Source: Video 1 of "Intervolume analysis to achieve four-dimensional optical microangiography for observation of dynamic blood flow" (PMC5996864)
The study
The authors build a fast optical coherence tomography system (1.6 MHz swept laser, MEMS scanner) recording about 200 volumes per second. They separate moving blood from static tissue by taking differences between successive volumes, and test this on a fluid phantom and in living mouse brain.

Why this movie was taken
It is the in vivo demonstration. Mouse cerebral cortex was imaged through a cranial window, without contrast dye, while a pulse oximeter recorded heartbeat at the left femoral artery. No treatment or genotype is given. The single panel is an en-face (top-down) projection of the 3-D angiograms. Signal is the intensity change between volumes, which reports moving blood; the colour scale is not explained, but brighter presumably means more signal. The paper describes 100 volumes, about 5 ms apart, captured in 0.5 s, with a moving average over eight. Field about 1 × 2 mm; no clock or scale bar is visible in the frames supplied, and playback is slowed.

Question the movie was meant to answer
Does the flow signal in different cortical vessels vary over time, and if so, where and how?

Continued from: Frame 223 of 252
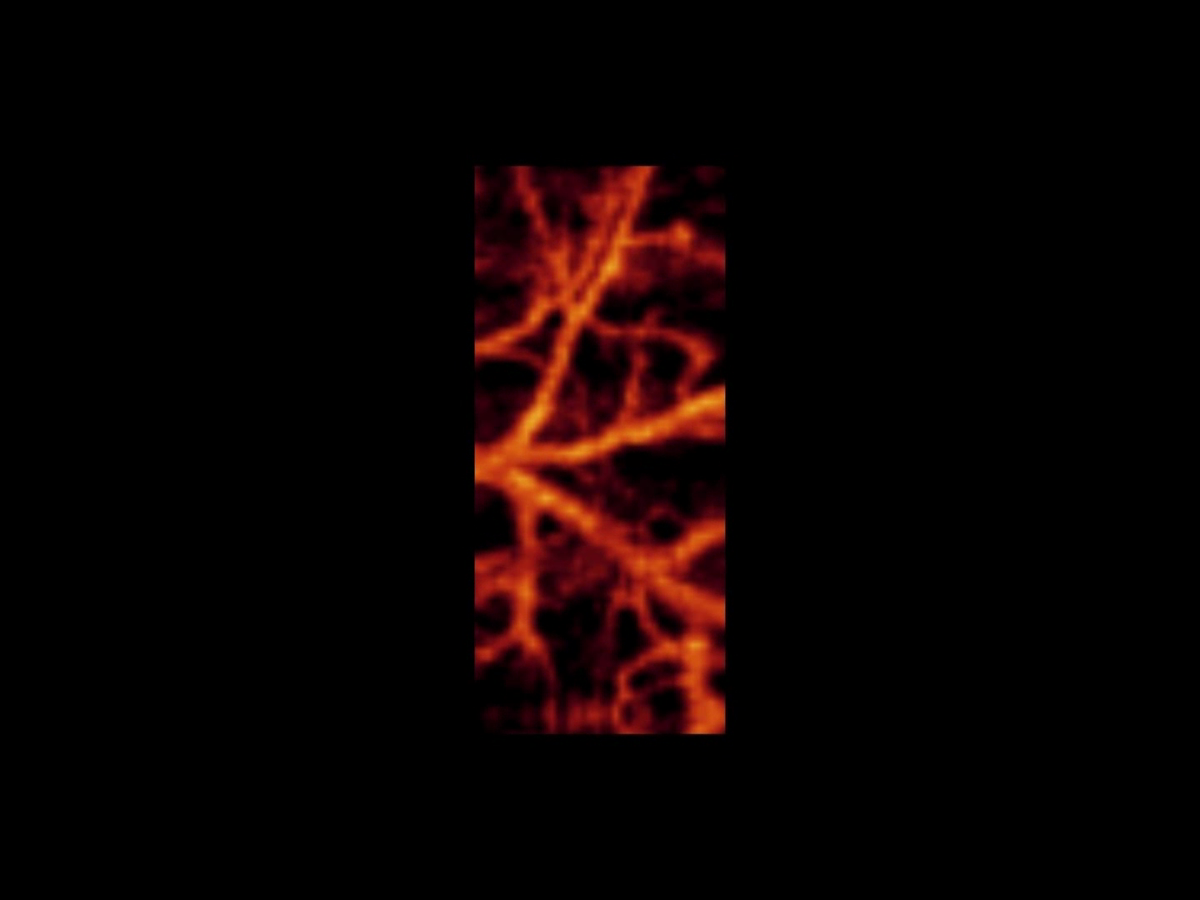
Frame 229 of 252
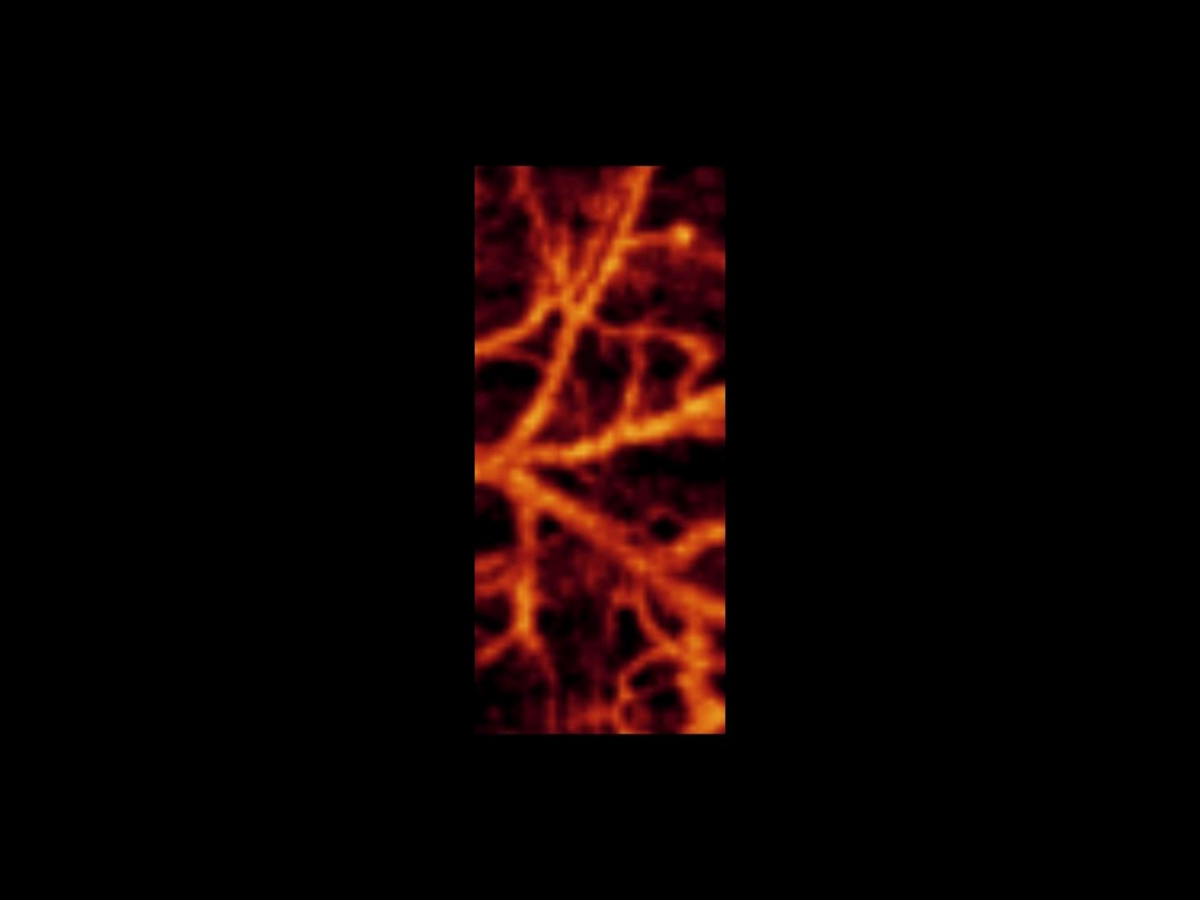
The whole network regains the signal it had just lost, within one angiogram, so this is mainly the end of the uniform dimming rather than a surge of blood. The volumes that produced a true flow fall would still be in the eight-volume average now, so so complete a rebound points to overall signal or display scaling, and it should not be read as a pressure pulse. The lower trunk's middle stretch and the hooked branch's bend only return to about their strength before the dimming. The bright-tipped branch rebounds strongly at its compact end but stays below its earlier level.

Some changes go further. The descending vessel's short segment and the far end of the large trunk beside the arched branches end above where they stood before the dimming, and the straighter branch becomes continuous up to the hooked branch, probably by rising above detection. Faint haze also ends about a fifth higher than before, spreading through the tissue between the bright-tipped and hooked branches and beside the descending vessel, so slight movement may add to these gains. The diagonal trunk near its origin barely changes, as it did during the dimming. If timing is even, only about 12 ms passes.

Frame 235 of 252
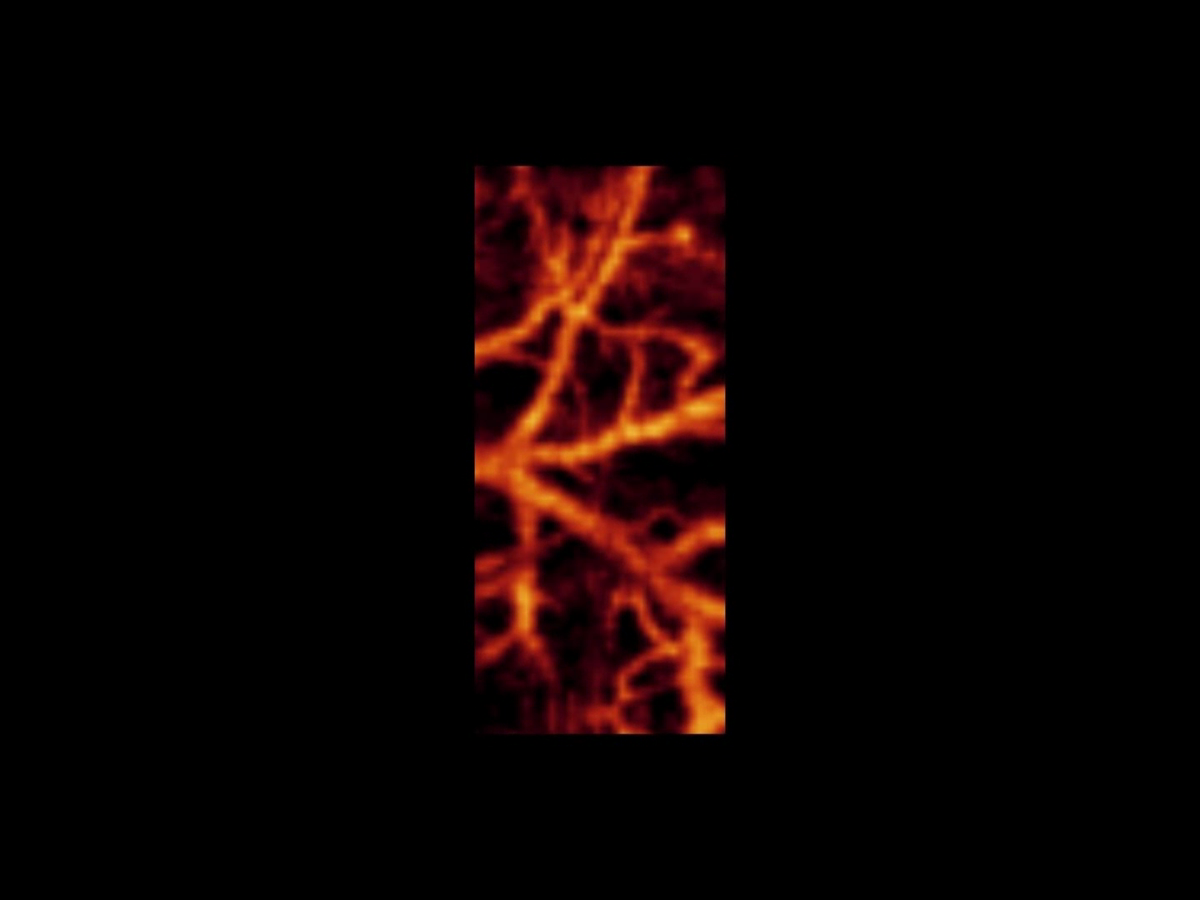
Moving blood keeps its signal in the large vessels while the tissue between them darkens by about a sixth, so the two are separable here: the haze was probably a brief movement, and what remains in the vessels is mostly blood. Haze clears in a single step, most strongly from the territory between the diagonal trunk and the descending vessel, where it nearly halves, and from other patches across the field. Against this, the lower trunk brightens slightly around and beyond the straighter branch, and the middle of the large trunk beside the arched branches fills into a continuous bright stretch. The descending vessel's short segment rises only a few per cent. The bright-tipped branch instead fades by nearly a tenth at its tip.

These are small, mixed changes and not a uniform pulse surge: the diagonal trunk weakens a little where the side vessel joins it, while the bundle's convergence brightens to a compact spot. Local red-cell passage or speckle remains likely. If timing is even, only about 12 ms passes, well within the averaging window.

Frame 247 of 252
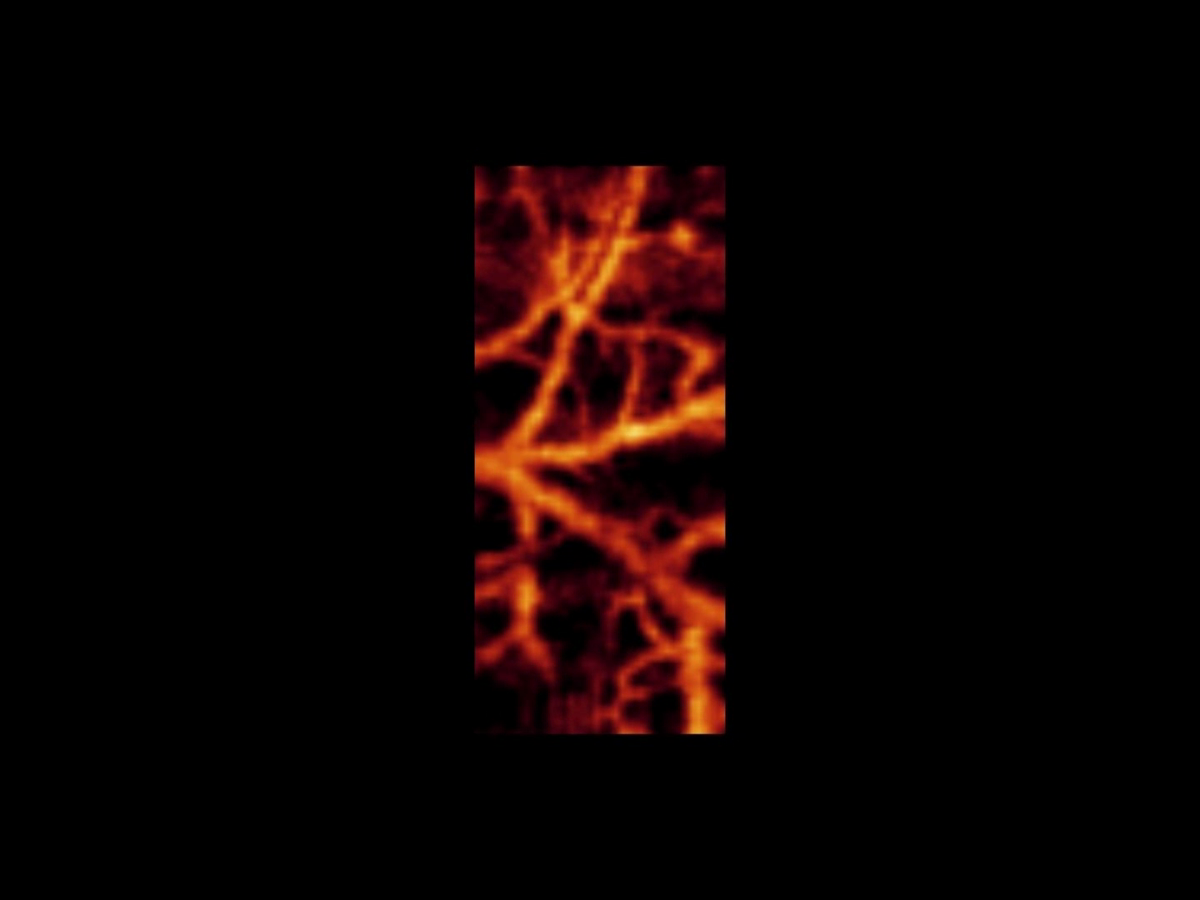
Red-cell signal concentrates where vessels join: the lower trunk brightens by nearly a fifth to a compact spot at the straighter branch's junction, and the bundle's convergence strengthens with the trunk limb leading to the bright-tipped branch. Haze around the bundle rises too, ending at a dark strip just beyond the hooked branch, so movement probably inflates the bundle's gain. Haze close beside the lower trunk also rises, though tissue further below darkens; the gain is confined to one spot rather than spread along the trunk's level, so a local change in red cells or speckle is more likely there.

Elsewhere signal falls: the diagonal trunk dims slightly, the side vessel joining it weakens, the large trunk beside the arches narrows at its far end as haze at its level falls, and the descending vessel fades above its short segment. At that vessel's fork the side limb weakens by about a tenth and its partner thickens by about as much, a partial shift back that argues against a lasting unequal division of red cells.

If timing is even, about 24 ms passes. Flow signal clearly varies by vessel and position, but without the heartbeat trace I cannot separate cardiac modulation from local cell passage, speckle and motion.

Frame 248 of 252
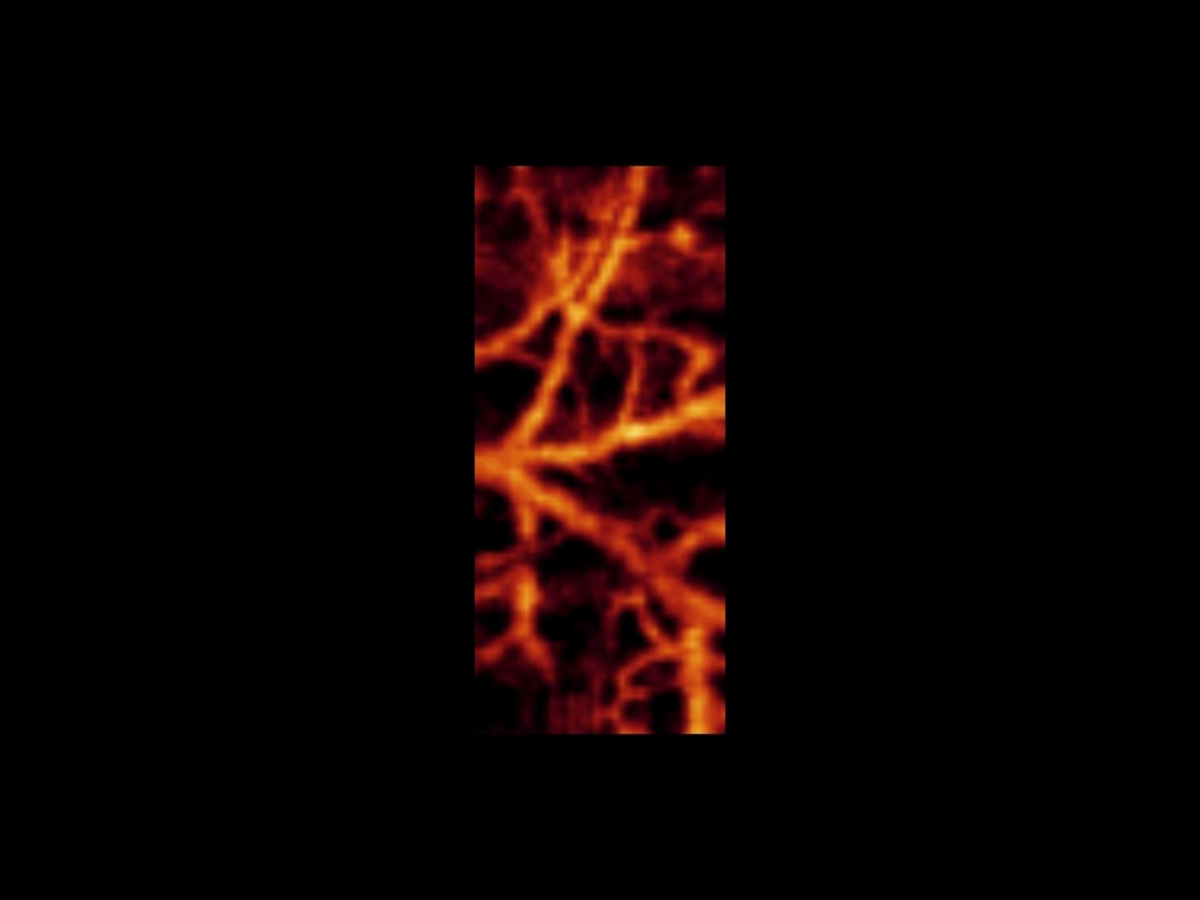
The cortical network shows no visible change: moving blood holds the same pattern in the trunks, the descending vessel and its fork, and the tissue between them stays equally dark. This does not show that flow paused. Each averaged angiogram in this movie is held for six frames, and this is the second frame of the last one. If timing is even, one movie frame covers about 2 ms, while a new angiogram arrives about every 12 ms. Red cells would have kept moving in that time, but no new measurement records it. For the same reason, step-like changes elsewhere in the movie reflect the display interval and should not be read as the speed of a blood-flow response.

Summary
Red blood cells streaming through the cortex's surface vessels and their branches change the scattered light between volumes, while still tissue largely cancels. Capillaries in the darker areas may flow undetected. The major vessels stayed perfused along the same routes throughout, with no clear evidence of opening, closure or constriction.

The movie holds 42 angiograms, each for six frames, and the third repeats the first, so 41 are distinct. Times assume 252 frames evenly spanning 0.5 s, about 12 ms per angiogram; the overlap between successive images fits eight-volume averages at that spacing. Tissue haze fell by about 50 ms (frame 25), partly returned and fell again by 95 ms (49), then rose in bands crossing vascular territories near 190 ms (97). It shifted level (115), cleared by about 300 ms (151), and rose again from 360 ms (181). The lower trunk and the arches' trunk gained signal near 300 ms (151) without matching haze. A focal burst crossed the upper trunk near 420–440 ms. The whole network dimmed by about a tenth for one angiogram (223–228) and rebounded (229), probably a scaling change rather than blood flow. Near 490 ms (247) the lower trunk brightened at its junction with the straighter branch.

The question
Partly. Flow signal varies over time and differs between vessels. The most convincing changes occur where haze at the vessel's own level is steady or falling: the lower trunk's junction (49), the trunk gains (151), the recoveries of the straighter branch and the descending vessel's segment (163), and the arches' junction (193). Gains at 97, 205 and elsewhere coincide with haze at the same level and are less secure.

No pulse is demonstrated. After allowing for haze and the one-angiogram dimming, I find no shared rhythm across the large vessels; one of about 2% of their displayed signal should have been detectable. Arteries and veins varying out of phase could hide from this test. Signal is not a calibrated speed, and without the femoral trace, or knowing arteries from veins, I cannot assign changes to the heartbeat.

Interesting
First, the vessels' variation is nearly forgotten after about three angiograms, close to the 40 ms averaging window. That is what independent volume-to-volume fluctuations would give, as from passing red cells or speckle, rather than slower flow changes. Brief focal bursts (181 in the arches' trunk, 211–222 in the upper trunk) fit this. Confidence is moderate. The unaveraged volumes, with a static-scatterer control and fast two-photon line scans, would separate cells from speckle.

Second, the tissue haze forms full-width bands about half a millimetre apart that strengthen roughly every 40–45 ms. This is faster than typical mouse heartbeats and unlike capillary branching. Bulk motion makes such lines in skin angiograms (PMC7490763); vibration or scan instability would too. I am fairly confident that it is not capillary filling, less so of its source. Imaging a still phantom on the same stage, then the brain with the pulse trace, would decide.

Third, the descending vessel's far fork shifted signal toward its side limb by frames 223–229 and partly back by 247. If it diverges, red cells may divide unequally from moment to moment. Confidence is low, since flow direction is unknown, and the side limb was also strong around 127–150. Tracking labelled red cells in both limbs would test it. The bright-tipped branch's compact end is probably a vessel turning steeply into or out of the cortex; depth-resolved and Doppler OCT would show its course and flow direction.

